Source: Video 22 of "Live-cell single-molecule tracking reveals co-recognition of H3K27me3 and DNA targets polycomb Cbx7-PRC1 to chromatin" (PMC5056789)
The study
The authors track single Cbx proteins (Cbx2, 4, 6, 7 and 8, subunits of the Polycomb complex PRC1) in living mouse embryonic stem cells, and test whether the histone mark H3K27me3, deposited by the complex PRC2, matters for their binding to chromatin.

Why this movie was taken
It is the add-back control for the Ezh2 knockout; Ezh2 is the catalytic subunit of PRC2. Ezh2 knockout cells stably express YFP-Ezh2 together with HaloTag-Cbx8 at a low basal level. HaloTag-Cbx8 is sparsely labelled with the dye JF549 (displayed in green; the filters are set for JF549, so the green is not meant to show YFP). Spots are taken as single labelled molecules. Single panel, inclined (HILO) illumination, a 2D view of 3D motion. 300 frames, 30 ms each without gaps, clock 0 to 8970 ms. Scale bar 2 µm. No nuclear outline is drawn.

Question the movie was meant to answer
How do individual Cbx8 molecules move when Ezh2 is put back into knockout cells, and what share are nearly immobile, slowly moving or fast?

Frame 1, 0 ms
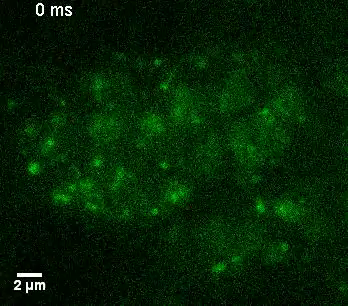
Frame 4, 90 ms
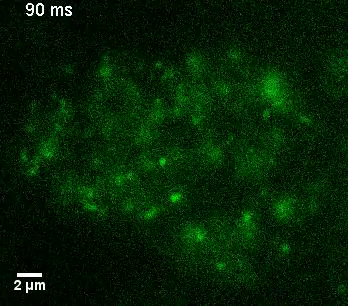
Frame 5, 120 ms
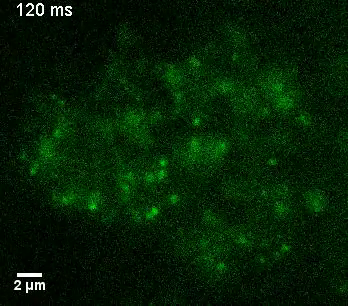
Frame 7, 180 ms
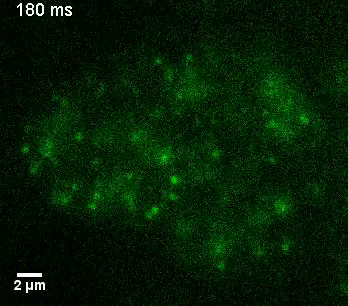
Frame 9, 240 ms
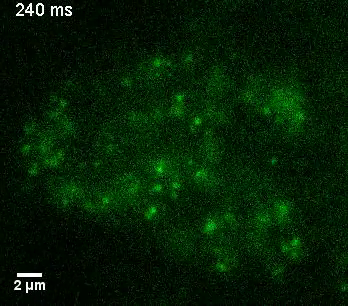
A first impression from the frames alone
One lower-right site is occupied repeatedly for over 3 s, alternating between a broad patch and a compact, very bright spot. Across the contact sheets, Cbx8 signal returns to the same place within about 0.2-0.3 µm at 0, 90, 180, 240, 300, 630, 780, 1020-1350, 1770-2280, 2940, 3060 and 3330 ms. It is missing or weak at 420, 1710, 2550 and 2790 ms. It is often wider than a single compact spot, becomes one of the brightest objects in the movie at 2940 ms and is gone at 3570 ms. The notes follow only its later part as one bright molecule, and the summary omits it. Inference: it could be a small Polycomb-rich locus visited by several Cbx8 molecules, or a bound molecule or group on chromatin moving through focus. The width and the late flare are hard to explain with one steady, in-focus dye.

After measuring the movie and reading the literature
One flickering bound Cbx8 spot, not repeated visits
A place in one nucleus that seemed to be visited again and again is better read as one stationary, flickering Cbx8 spot that sharpens over 3.5 seconds and then disappears; how many dye molecules it holds could not be settled.

Limits first. This is one site in one cell, in a compressed display movie. The number of dyes, the cause of the flicker, and whether the end is bleaching or release could not be tested.

The first reader saw Cbx8 signal return many times to one place and suspected a locus visited by several molecules. The place is real, but the repeated visits come from sampling a flickering spot with still frames. It is found in 101 of the first 112 frames, against 2 for a typical position. Over frames 1-119 the signal reaches the empty level in only 4 frames, and spot detection never misses it for more than 3 in a row. The 420 ms frame was one of the dark ones; at the other 'missing' times the spot is dim. It does not alternate in width. It narrows gradually from a sigma of 6.4 to 3.3 pixels, and it is gone between frames 119 and 120.

This fits Cbx8 bound to chromatin that moves toward focus. Similar narrowing occurs at 7 of 17 persistent sites here, and at 2 of 6 and 3 of 13 in the wild-type Cbx8 and H2A movies. A neighbour matches it in brightness and abrupt end. Several compact sites do not change, so a shared focus drift is not shown.

Several measurements speak against the simplest version, a single dye. The site is about 2.5 times brighter than typical compact sites. Its fitted flux falls as it narrows, although bright neighbours inflate the first frames. Change-point analysis gives one level at a strict penalty but four segments at a medium one, with a brighter step at frames 96-100; the wide aperture shows one level at both. The flare passes a shuffle test (p=0.016), yet a distant site brightens almost twofold in the same frames. Flicker is 0.31 here and 0.28-0.59 across the 17 sites, but only 0.11 in H2A, so it belongs to this movie and is unexplained. After the loss, returns to the site are matched by 12% of nuclear positions and 5% of nearby ones, which is not convincing evidence for a preferred locus.

I hold one continuous bound spot at about 85% and a single dye throughout at about 55%. The source paper reports the pooled bound fraction for this condition (30%), not this site. Long-bound PRC1 molecules with brief losses from blinking or focus are already described, and immobile molecules are expected to stay visible until they bleach. The finding is ordinary.

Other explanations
1. A bound spot joined briefly by extra molecules (early frames, or the flare at 96-101). For: flux excess; change-points at one penalty; shuffle test p=0.016. Against: one level at the strict penalty and in the wide aperture; another site, (61,104), brightens 1.95-fold in the same frames. About 25%, inside the continuous-spot reading.
2. A multi-dye cluster throughout. For: brightness, early width, falling flux. Against: one abrupt end and no resolved downward staircase in frames 21-119. About 8%.
3. A locus visited by successive molecules. For: 8 detections in frames 121-300, matched by only 5% of nearby positions. Against: matched by 12% of nuclear positions, so not significant nucleus-wide; no gap longer than 3 frames before the loss; no marker in the movie. About 6%.
4. Chance crossings, display scaling or movie fault. Against: 101 of 112 against a local median of 2; no repeated frames; no clipping; no correlation with whole-field signal (-0.04). Below 1%.

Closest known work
Nearest: PMC7873255 (opened, passages): PRC1 tracking in live ES cells; bound RING1B molecules last many seconds, bleach within a few seconds in fast imaging, and single-frame losses are attributed to blinking or loss of focus. Same kind of behaviour; different subunit.
PMC5056789 (source, opened): same movie; pooled bound fraction, not this site.
PMC5809147 (Spot-On, opened): immobile molecules stay in view until they bleach, while fast ones leave focus in depth.
Left as new: nothing biological. Only the description of this site, and the unexplained stronger flicker in this movie.

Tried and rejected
Integer intensity levels: not resolved. Clipping or repeated frames: no. Shared brightness change: no. Frame-scale flicker from visible defocus: width unrelated to aperture signal (rho 0.00) and to peak (-0.15). Excess revisits after loss: not significant nucleus-wide, borderline locally (5%). Common sideways drift: none seen. Not possible here: raw photon counts, depth position, Ring1b or Polycomb-body marker, separating bleaching from release.

